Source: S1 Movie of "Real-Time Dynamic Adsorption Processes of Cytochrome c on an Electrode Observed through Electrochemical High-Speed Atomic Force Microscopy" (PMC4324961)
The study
The authors built a high-speed AFM whose sample stage is also a working electrode, so that surface topography and electron transfer of a redox protein can be recorded together. The protein is purified horse heart cytochrome c; no cells are filmed.

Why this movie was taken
It is the main recording on gold (111) coated with a monolayer of 11-mercaptoundecanoic acid (MUA), in 10 mM phosphate buffer, pH 7.0. Cytochrome c was added at 0 s (final 7.1 µM). Left: AFM topography, 150 × 150 nm, 2 frames per second, scale bar 30 nm; there is no fluorescent label, and brighter conventionally means higher. Right: synchronized cyclic voltammogram, current (nA) against voltage versus an Ag wire, scanned at 100 mV/s, about 4.5 s per sweep; red appears to be the current cycle and grey earlier ones. The inset is probably the background-subtracted curve. The printed clock runs from 315 to 544 s; playback is 10-fold speed.

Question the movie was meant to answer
After cytochrome c is added, does the electrode surface change, when and how, and how does the current recorded at the same time behave?

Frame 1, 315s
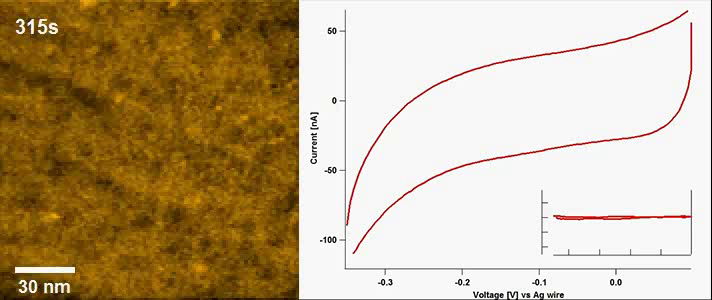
Horse heart cytochrome c is a roughly 3 nm globular protein whose covalently held heme iron cycles between Fe(III) and Fe(II). In mitochondria it shuttles electrons from complex III to complex IV, docking on both through a ring of lysines around the exposed heme edge. Here a monolayer of MUA on gold stands in for those partners: at pH 7.0 some of its carboxyl ends are negatively charged and should attract the lysine face, and on carboxyl-ended monolayers the heme side of the protein does appear to face the electrode [PMC4000547]. Electrons would then have to tunnel through the alkyl chains between heme and gold. The experiment asks whether protein arriving on the surface brings a heme current with it.

At 315 s, more than five minutes after addition, the electrode still looks essentially uncovered. The topography is a fine, low grain crossed by shallow troughs and depressions, probably gold or monolayer relief, with only a few raised spots several nanometres wide, which could be anchored protein or defects. Molecules that land briefly or slide quickly could be missed at 2 frames per second. The voltammogram agrees: its broad envelope is mainly charging of the monolayer, the steeper cathodic current at negative voltage is perhaps residual oxygen reduction, and the nearly flat inset shows no clear heme oxidation or reduction peaks. Any electroactive bound population is therefore too small to detect.

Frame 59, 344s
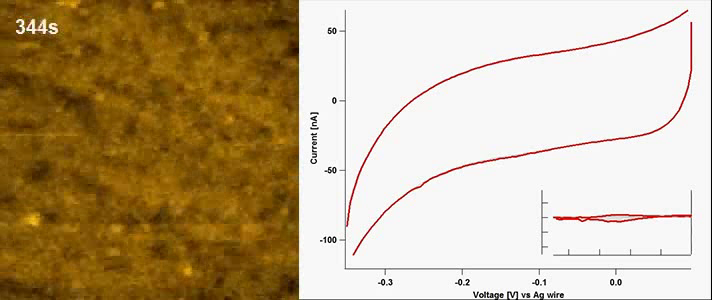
Cytochrome c has probably begun exchanging electrons with the gold before any protein layer can be seen. A new voltammogram appears every 10 s, and those at 324.5 and 334.5 s bring out a shallow pair of opposed humps near −0.13 V, about half a nanoampere high and then nearly one. Oxidation and reduction humps at nearly the same potential are what a surface-bound heme cycling between Fe(II) and Fe(III) would give, though background subtraction leaves room for doubt. The small cathodic notch near −0.25 V has no return partner, so it is probably not heme.

The topography has not answered yet. The spread of heights stays flat, successive images are almost the same, and the troughs and the few raised spots keep their places, so the spots are either anchored protein or defects. The current averages over the whole electrode, so sparse or fast-sliding molecules could carry it without being resolved here.

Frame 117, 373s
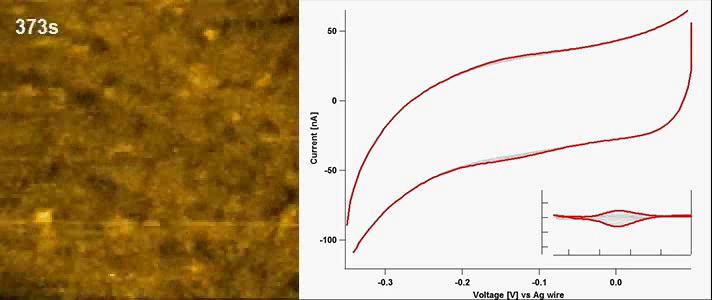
Electroactive cytochrome c is now probably building up on the MUA surface. Its paired oxidation and reduction humps grow to about 2 nA by 373 s, and both branches of the main voltammogram bulge away from earlier cycles near −0.14 V. Capacitive charging elsewhere hardly changes, so this looks like added heme current rather than a failing monolayer. Nearly aligned, bell-shaped peaks suggest bound hemes cycling between Fe(III) and Fe(II), with tunnelling fast enough to follow this scan. Growth could mean more molecules arriving, or more turning their heme edge toward the carboxylates. The earlier −0.25 V notch disappears and another comes and goes near −0.05 V, supporting noise rather than a redox couple.

The surface is just starting to follow. From about 355 s the spread of heights creeps up, by some 8% at 373 s, and raised features begin to outweigh pits. Faint raised material gathers beside the brightest anchored spot, and another fixed spot stands out more. A little protein may therefore be staying long enough to image, although scan-line streaks also begin and there is no layer. Much of the active population may still be too mobile to resolve, or bound elsewhere on the electrode.

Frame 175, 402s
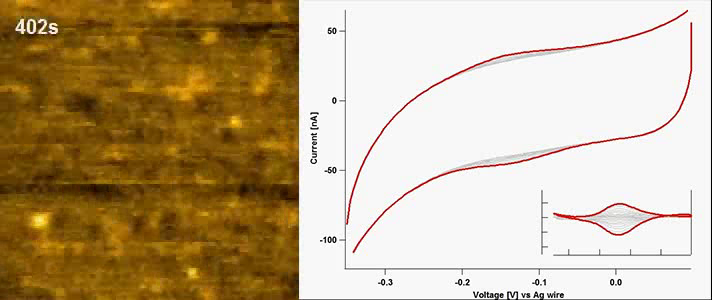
Electroactive cytochrome c is still accumulating, gradually rather than in a burst. Both heme humps roughly double in height by 402 s, to about 4–5 nA, while their potential hardly changes. The hemes joining the current therefore probably sit in a similar environment and tunnel about as readily as those before them. This fits more molecules docking, or bound ones turning into a productive orientation. At micromolar concentration, diffusion from well-mixed buffer could cover a surface within seconds, so the slow rise suggests slow mixing or a slow binding or orienting step.

The topography is now following. The spread of heights is about 15–20% above its starting level, and the gain is mostly raised features that keep their places, as expected if protein is being held on the MUA. The anchored spots and main depression persist, and a raised patch roughly 15–20 nm across, faint at 373 s, is clear from about 390 s. It could be a few molecules held together. From about 387 s the scan lines also become streakier, perhaps from mobile protein between tip and monolayer, though the full-width dark bands look like tip or feedback disturbance. There is still no continuous layer.

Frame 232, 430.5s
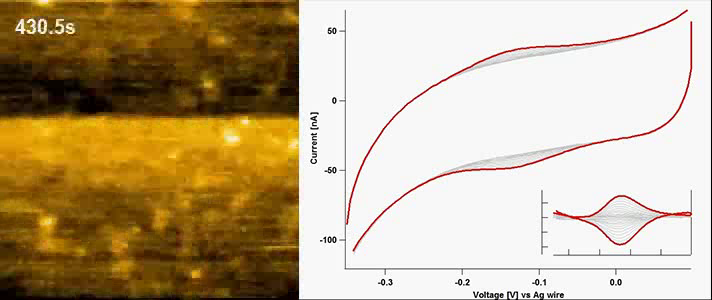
Electroactive cytochrome c keeps accumulating at a steady pace. By 430.5 s the heme humps stand about two-thirds higher than at 402 s, still near the same potential and with no sign of levelling off. The bound population is probably well short of saturation, and newly contributing hemes behave like the earlier ones. The charging envelope holds, so the monolayer remains a working tunnelling barrier.

Protein is probably collecting on the surface too. Even before 430.5 s the spread of heights has reached about 30% above its starting level, and raised features cover roughly twice the area they did at 315 s. The large patch persists, and from about 407–416 s other patches 5–10 nm wide become clearer near the lower anchored spots and recur in place. They could be small groups of molecules held long enough to image. The underlying troughs are still recognisable between them, so most of the gold relief is not yet hidden.

The broad raised band at 430.5 s is probably not a layer forming: its straight, full-width edge follows a scan line, so the tip or feedback likely jumped, perhaps after touching loose protein. The current shows no matching jump.

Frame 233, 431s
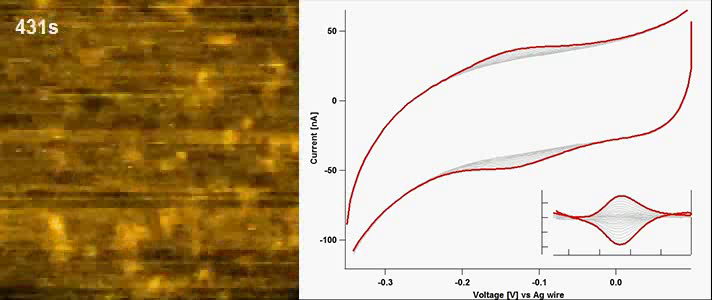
The protein population on the MUA surface has not measurably changed in this half second. The broad raised band is gone in the very next image, and the depression and grain it covered are back. A protein layer would have had to form and leave within one frame, so this supports a brief tip or feedback jump. The anchored spots and small patches in the lower part of the area are still there, as expected for molecules held in place or fixed defects.

Elsewhere the image is streakier, with a few soft raised patches that were not distinct before. They could be cytochrome c molecules sliding or being nudged by the tip as it settles, but one frame cannot separate that from flicker. The heme humps are identical, which says little: a full oxidation–reduction cycle takes about 9 s, and the displayed voltammogram has not been replaced since 424.5 s. The current therefore cannot test whether anything bound or left in this interval.

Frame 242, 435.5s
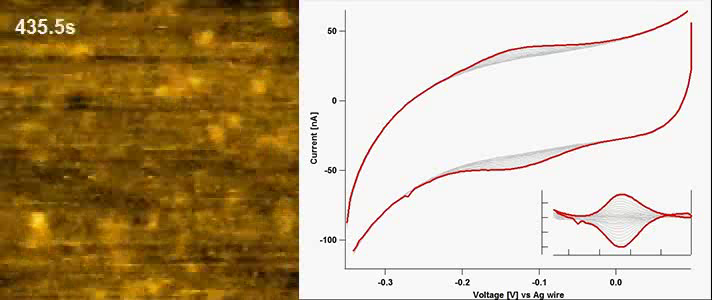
The electroactive cytochrome c population makes one more small gain. At 434.5 s a new voltammogram replaces the one displayed since 424.5 s, and both heme humps rise by about 7–9% near the same potential, in line with the gradual accumulation so far. A small cathodic notch near −0.27 V has no return partner, so it is probably noise. It falls at the same potential in the inset as in the main curve, which supports a shared axis and places the heme humps near −0.13 V.

Some protein may be binding only briefly. Above the lower anchored spots, a spot several nanometres wide is not distinct at 431 s, holds its place from 432 to 433 s, and is gone by 434 s. It could be a molecule or small cluster that docked for about a second, then left or slid away, possibly pushed by the tip. The brightest anchored spot and the depression remain. There is still no layer, and streaks return by 435.5 s.

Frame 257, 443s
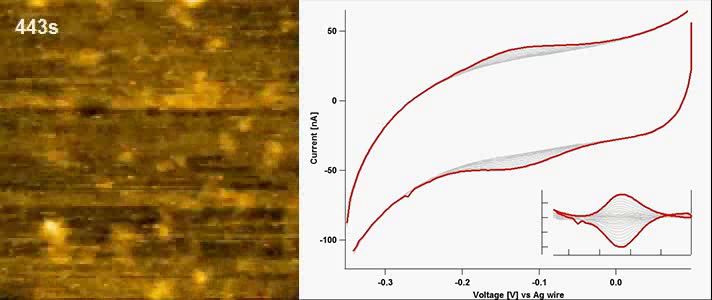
Cytochrome c is probably still being added at sites that already held raised material. The patch about 30 nm from the depression had been faintly raised for more than a minute; from about 439 s it gains roughly half again in contrast and stays that way to 443 s. Another site, about 30 nm from the smaller of the lower anchored spots, was weakly raised at 435.5 s and nearly doubles in contrast by 441–443 s, forming a compact spot several nanometres wide. Either could be a molecule or small cluster joining a place where the carboxylates hold protein, rather than a first landing on bare MUA. The brightest anchored spot stands out more in some images too, but tip flicker could do the same. These features and the depression shift together by several nanometres, which is stage drift rather than protein sliding. There is still no continuous layer.

The current cannot test this, because the same voltammogram, notch included, is shown throughout. With one full cycle taking about 9 s, the unchanged humps do not mean that binding has stopped.

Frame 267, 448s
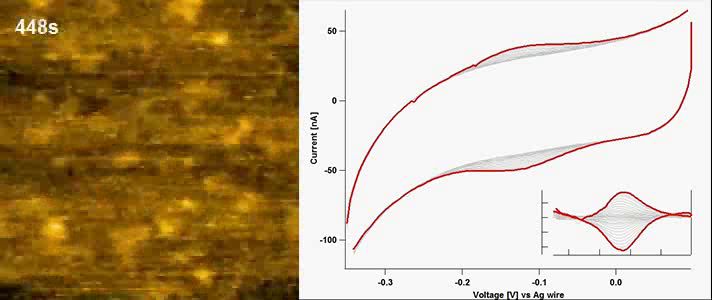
The electroactive cytochrome c population makes another small gain. A new voltammogram replaces the held one at 444.5 s, and both heme humps are about a tenth taller near the same potential. Ten seconds have passed since the last update, as expected for a full cycle and a short pause. The −0.27 V notch is gone and small kinks appear instead on the anodic branch, which supports noise over a redox couple.

The surface is gaining in the same direction. The spread of heights is about 40% above its starting level and still climbing, mostly through raised features. The patch about 30 nm from the depression and the compact spot beside the lower patches both keep their increased contrast to 448 s. Such stays would suit molecules or small clusters held by several lysine–carboxylate contacts, though a fixed defect with protein joining it remains possible. The brightest anchored spot also persists.

The depression fades at 446.5–447 s and is partly visible again at 448 s. Because streaks increase then, poorer tip tracking is likelier than protein filling it. No continuous layer is resolved.

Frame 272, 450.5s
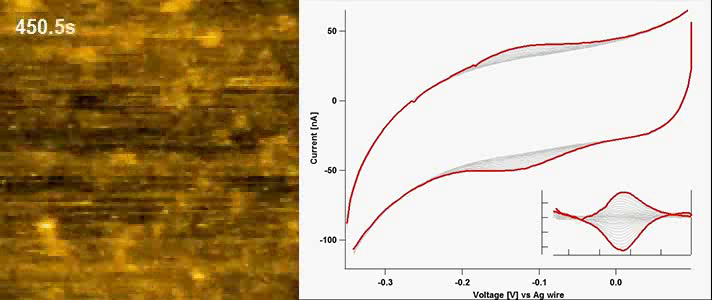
Cytochrome c shows no clear gain or loss on the MUA surface over these 2.5 s. The patch about 30 nm from the depression weakens at 448.5 s but is distinct again from 449 to 450.5 s, so the site keeps the stronger contrast it took on at about 439 s. If this is protein, several lysine–carboxylate contacts are probably holding it, but a 2 frames per second recording cannot exclude one molecule leaving and another taking its place, and a defect beneath it would also look stable. The brightest anchored spot persists; a raised arm beside it at 450 s is not clearly kept in the next image.

The depression is sharp again by 450 s, which supports poor tip tracking, not protein filling it, as the cause of its earlier fading. The same voltammogram is displayed throughout, so the current cannot report on binding here.

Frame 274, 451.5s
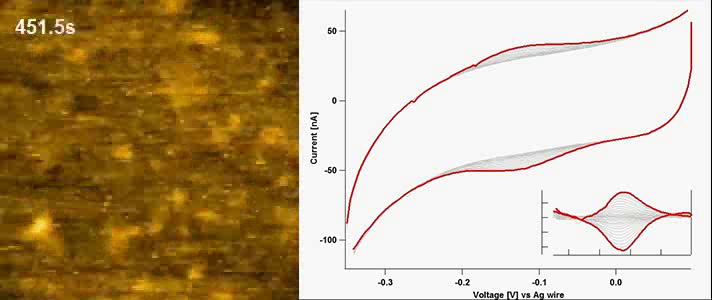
Cytochrome c shows no resolved net gain or loss on the MUA surface in this second, but the anchored features are easier to read. The patch about 30 nm from the depression is compact and distinct at 451.5 s, as it has been for many seconds, and the brightest anchored spot looks broader. Protein could have joined that spot, but the dark bands and streaks fade at the same time, so better tip tracking is an equally good reason.

Several weaker raised spots in the lower part of the area also stand out now. One was faintly present in the same place at 450.5 and 451 s, so it was probably uncovered by the clearer scan, not newly docked. A patch farther from the depression looks elongated at 451 s and compact half a second later, which could be a loosely held molecule moving or scan distortion. There is still no continuous layer, and the unchanged voltammogram is the held cycle, so it cannot decide.

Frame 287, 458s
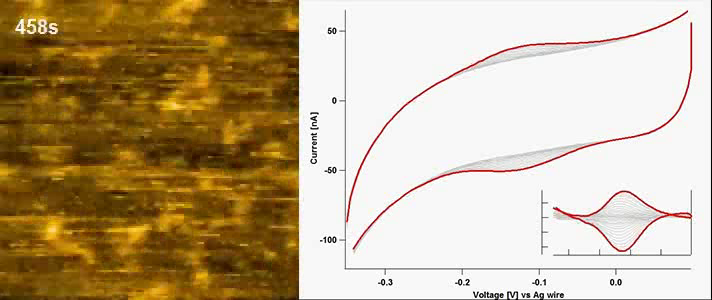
The electroactive cytochrome c population makes another small gain. A new voltammogram replaces the held one at 454.5 s, and both heme humps are only 2–4% taller. This step is smaller than the previous one, but one noisy cycle cannot show that binding is approaching saturation. The small anodic kinks are gone, so they were probably noise too.

The surface keeps changing faster than that small step in current. The spread of heights is now about half again its starting level, raised features cover roughly three times their starting area, and differences between successive images are growing as well. Protein is therefore probably both collecting and moving more. The patch about 30 nm from the depression fades at 453 s, is clear again at 456–457 s and is still raised at 458 s; its contrast varies, as it might if loosely held protein rocked or exchanged there, but tip noise could do this over a fixed defect. The brightest anchored spot and its neighbouring patches persist. A raised bridge among those patches at 452.5 s breaks up by 453.5 s, so it was not lasting growth.

Streaks strengthen at 458 s, possibly from mobile protein or poorer tip tracking; no continuous layer is resolved.

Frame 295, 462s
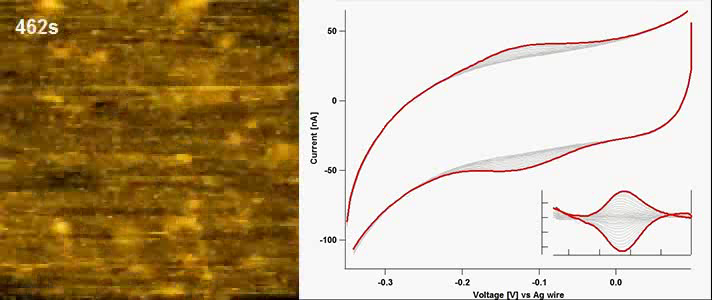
Cytochrome c may be visiting the MUA surface for different lengths of time, on a surface that is getting busier. At 458.5 s a compact bright spot several nanometres wide stands about 30 nm from the depression, which itself stays low. The same site was weakly raised half a second before and around 455 s, and it loses most of its height by 459 s. That would fit molecules landing repeatedly at one place and leaving or sliding away within a second, although a tip artefact is possible in any single image. Another spot, about 45 nm from the depression, is at background level until 461 s, appears strongly at 461.5 s and is weaker at 462 s, a second candidate for brief docking.

The brightest anchored spot persists throughout, and the raised patches across from it look broader and more joined at 461.5–462 s. Earlier bridges there broke up, so this is not yet growth. The long-lived patch weakens among the streaks. The same voltammogram is held throughout, within one 10 s update, so the current cannot test any of these visits.

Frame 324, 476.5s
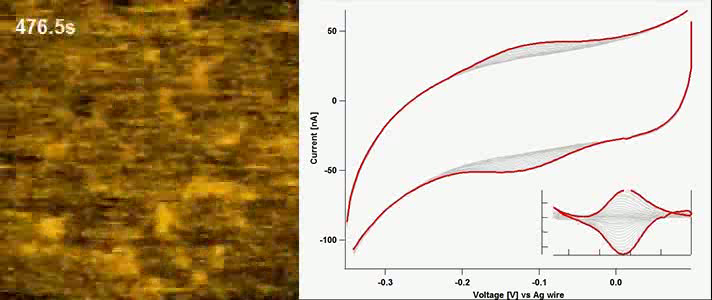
Cytochrome c has probably brought the MUA surface to its most mixed state so far, with raised protein and lower gaps side by side. From about 465 s the spread of heights stops climbing and stays about 55% above its starting level, and raised patches merge until they cover some three to four times their starting area. Differences between successive images are also at their largest, so much of this material is probably moving or exchanging. In a companion simulation of random, immobile adsorption, roughness peaks at half coverage, which makes this a possible midpoint of filling; mobile molecules and tip noise mean that it cannot be read as an exact coverage.

The heme current is close to levelling. Voltammograms at 464.5 and 474.5 s raise the reduction hump by about 4–5% each, while the oxidation hump gains about 3% and then nothing measurable. In the inset the oxidation hump runs past the top of its axis, but the main curve still shows it. A small cathodic kink near 0.0 V has no return partner and is probably noise.

The brightest anchored spot stays throughout, and the field drifts by only about 5 nm between 464.5 and 467.5 s. A bright spot at 467 s is mostly gone by 469 s, and an arched raised band appears only at 476.5 s. The depression is hard to see in single images but has not moved.

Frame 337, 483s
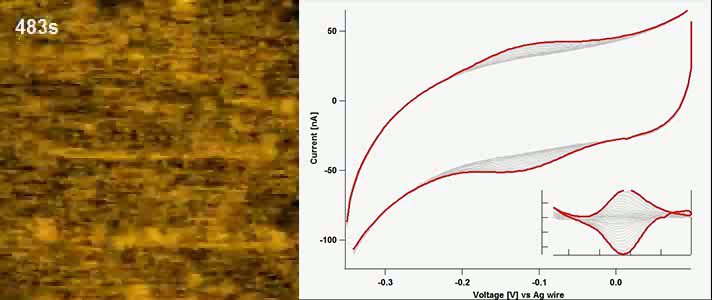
Cytochrome c has probably begun to close the gaps on the MUA surface, while remaining highly mobile. The spread of heights, until now rising, turns and falls by about a fifth between 476.5 and 483 s, and the heights are no longer dominated by raised patches. That is the direction expected when the low areas between molecules fill, although loss of protein or a changed tip could also flatten the image. Successive images resemble each other least at 480–482 s, as the separate patches give way to a finer, streaky texture. Molecules exchanging or sliding among weak lysine–carboxylate contacts faster than the half-second frame would blur the surface this way and hide anchored neighbours.

The brightest anchored spot almost disappears at 480 s but is recognisable in the same place at 481–483 s, so its brief loss was probably a tracking lapse. The smaller fixed spots sink toward the level of their surroundings together, as they would if the surface around them were rising. A low area on the opposite side recurs from 480 s, so coverage, if rising, is uneven. The arched band does not return, so it was transient.

The displayed voltammogram is unchanged for these 6.5 s, within one 10 s update, so it cannot show whether protein was gained or lost.

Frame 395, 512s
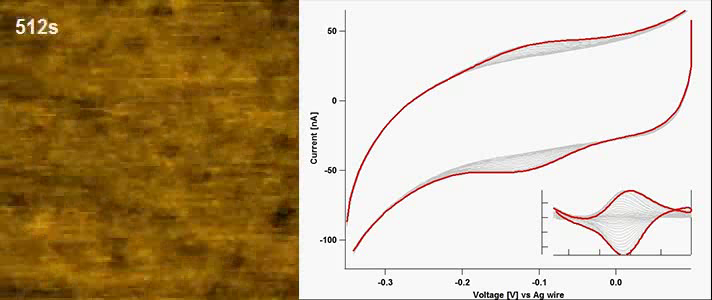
Cytochrome c has probably filled most of the imaged MUA surface, and the layer is settling. The spread of heights returns to its starting level by about 510 s, and successive images become more alike again after the restless minimum at 480 s, though less so than on the bare surface. Separate low gaps stand out at 485–497 s and then shrink or fade. Many lie where raised patches stood a minute earlier, so the contrast has inverted: perhaps the surroundings rose above protein that had stuck there first, or those patches were lost and refilled last. As the surface evens out, the troughs of the original gold relief show through again. A bare surface would show them too, but the small spots that stood on them at 315 s have nearly vanished and the brightest one has lost about half its later height, as if a thin layer were following the relief.

The heme current has stopped growing instead of falling, which also argues against loss of protein. The reduction hump reaches its full size, about 12 nA, with the 484.5 s voltammogram and holds it. The oxidation hump stays near 9 nA but its peak moves positive, from about −0.11 to −0.09 V, and re-enters the inset from 494.5 s. New arrivals may now lack room or a productive heme orientation.

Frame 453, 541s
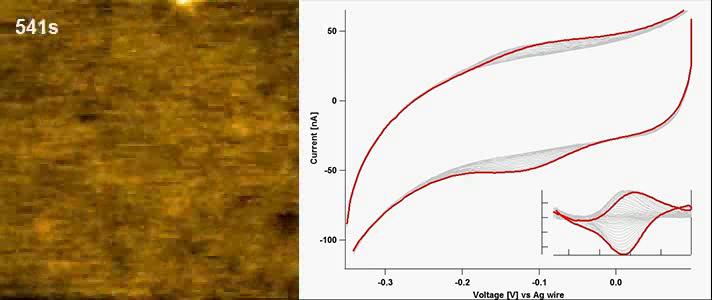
Cytochrome c seems to have reached a near-steady state on the MUA surface: a thin, fairly even layer that still exchanges or shifts locally, with no net gain in electroactive protein. The spread of heights stays at its starting level while the fluctuation between images is about twice that of the bare surface. Low spots at 526.5 and 541 s fall on places that were low before, the first at the site of the former large patch and the second at the original depression. Persistent relief covered more or less well from image to image explains them better than molecules leaving at random. The edge gap recurs, and the brightest anchored spot remains, at reduced height. The bright spot at the border at 541 s matches a fixed feature that shows there whenever the field drifts that way, so it is not newly bound protein.

The reduction current holds within a few percent, but the oxidation branch keeps changing. In the main curve itself its current near −0.14 V falls by about a quarter while current near 0 V rises, moving the peak to about −0.08 V. That could mean slower or more varied electron exchange in a crowded layer, or a slowly drifting background on the anodic sweep. A notch near −0.2 V in the voltammogram shown from 514.5 to 524 s then vanishes, as noise would.

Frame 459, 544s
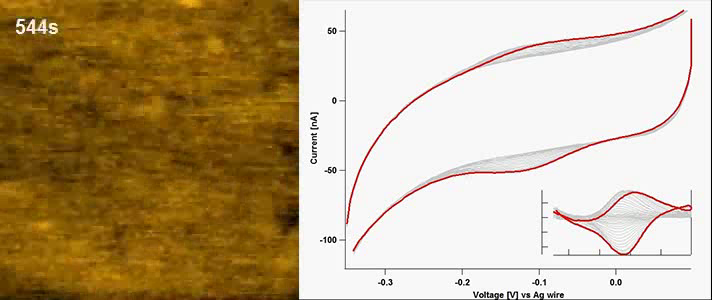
Cytochrome c ends the recording much as it was at 541 s: a thin, fairly even layer, probably still rearranging locally, with no measurable net gain. The low spots that come and go lie on fixed sites. At 542 s the original depression is low again together with the site of the former large patch; the depression is low at 543.5 and 544 s as well. Loosely held molecules vacating and refilling weak sites would do this, but so would uneven tip tracking over fixed relief. The edge gap stays open. The bright border spot recurs through 542.5 s and fades as the field drifts back, so it is a fixed feature leaving view rather than protein leaving the surface.

The voltammogram is the same held cycle, so it cannot test these changes. Over the whole movie, heme current appeared well before the surface roughened, was near its maximum when roughness peaked at about 465–477 s, and stayed high as the surface evened out. That order is consistent with mobile molecules exchanging electrons before a dense, slower layer could be imaged.

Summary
Cytochrome c docks through lysines around its heme edge. Here the negatively charged carboxyl ends of MUA probably stand in for its mitochondrial partners, and electrons tunnel through the alkyl chains between heme and gold. At 315 s the surface looked essentially bare, with a few fixed spots, and no heme current was clear. Paired oxidation and reduction humps emerged in the voltammograms of 324.5–334.5 s near −0.13 V and grew gradually while the charging envelope held, so electroactive protein accumulated on an intact monolayer. The surface followed later: from about 355 s the spread of heights rose, first as isolated raised patches and then as merging, restless ones, to a maximum about 55% above the start at 465–477 s. It then fell, back to the starting level by about 510 s, as the patches gave way to an even surface with shrinking gaps. Current levelled at about 474 s (oxidation) and 484.5 s (reduction) and stayed high to 544 s, so the smooth final surface is probably a filled, partly mobile layer. The raised band at 430.5 s was a tip or feedback jump.

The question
Yes: the surface changes, in two stages, and the current changes first. Roughness rises while protein patches collect and falls as the gaps close, the rise and fall that the companion simulation of random adsorption gives as coverage goes from zero through half to full. Heme current is absent at 315 s, about half its maximum in the voltammogram of 404.5 s, and about 95% of it when roughness peaks. A full layer remains an inference, because the final surface is as smooth as the bare one and shows the same gold relief. Three things support it: the reduction current persists, small spots that stood out on the bare surface are nearly buried, and in the companion high-salt movie a similarly even, shifting surface breaks up into patches and then fixed remnants, the reverse sequence. No absolute height is shown, and the current averages over the whole electrode, not just this 150 nm area.

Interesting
1. Current runs ahead of roughness. If every electroactive molecule were immobile and visible, roughness should peak near half the final current, about 405 s; it peaks roughly a minute later. Molecules sliding too fast to image may already exchange electrons. Moderately sure of the order, unsure of the cause, since the imaged area may simply lag the rest of the electrode. Faster imaging of several areas, with coverage measured by quartz crystal microbalance, would test this.

2. The contrast inverts: many gaps seen at 485–497 s lie where raised patches stood at 430–450 s. Protein that stuck first may sit lower than a later, upright layer, or those patches were lost and refilled last. Fairly sure of the overlap, unsure of the reason. Calibrated heights, and a salt wash of the same area to see whether the patches remain, would separate these.

3. After about 480 s the oxidation peak moves from about −0.11 to −0.08 V, and its current near −0.14 V falls, while the reduction peak stays near −0.12 V. Crowding might slow or diversify electron transfer, but a drifting anodic background would also do it, so confidence is low. Several scan rates and protein-free controls would decide.

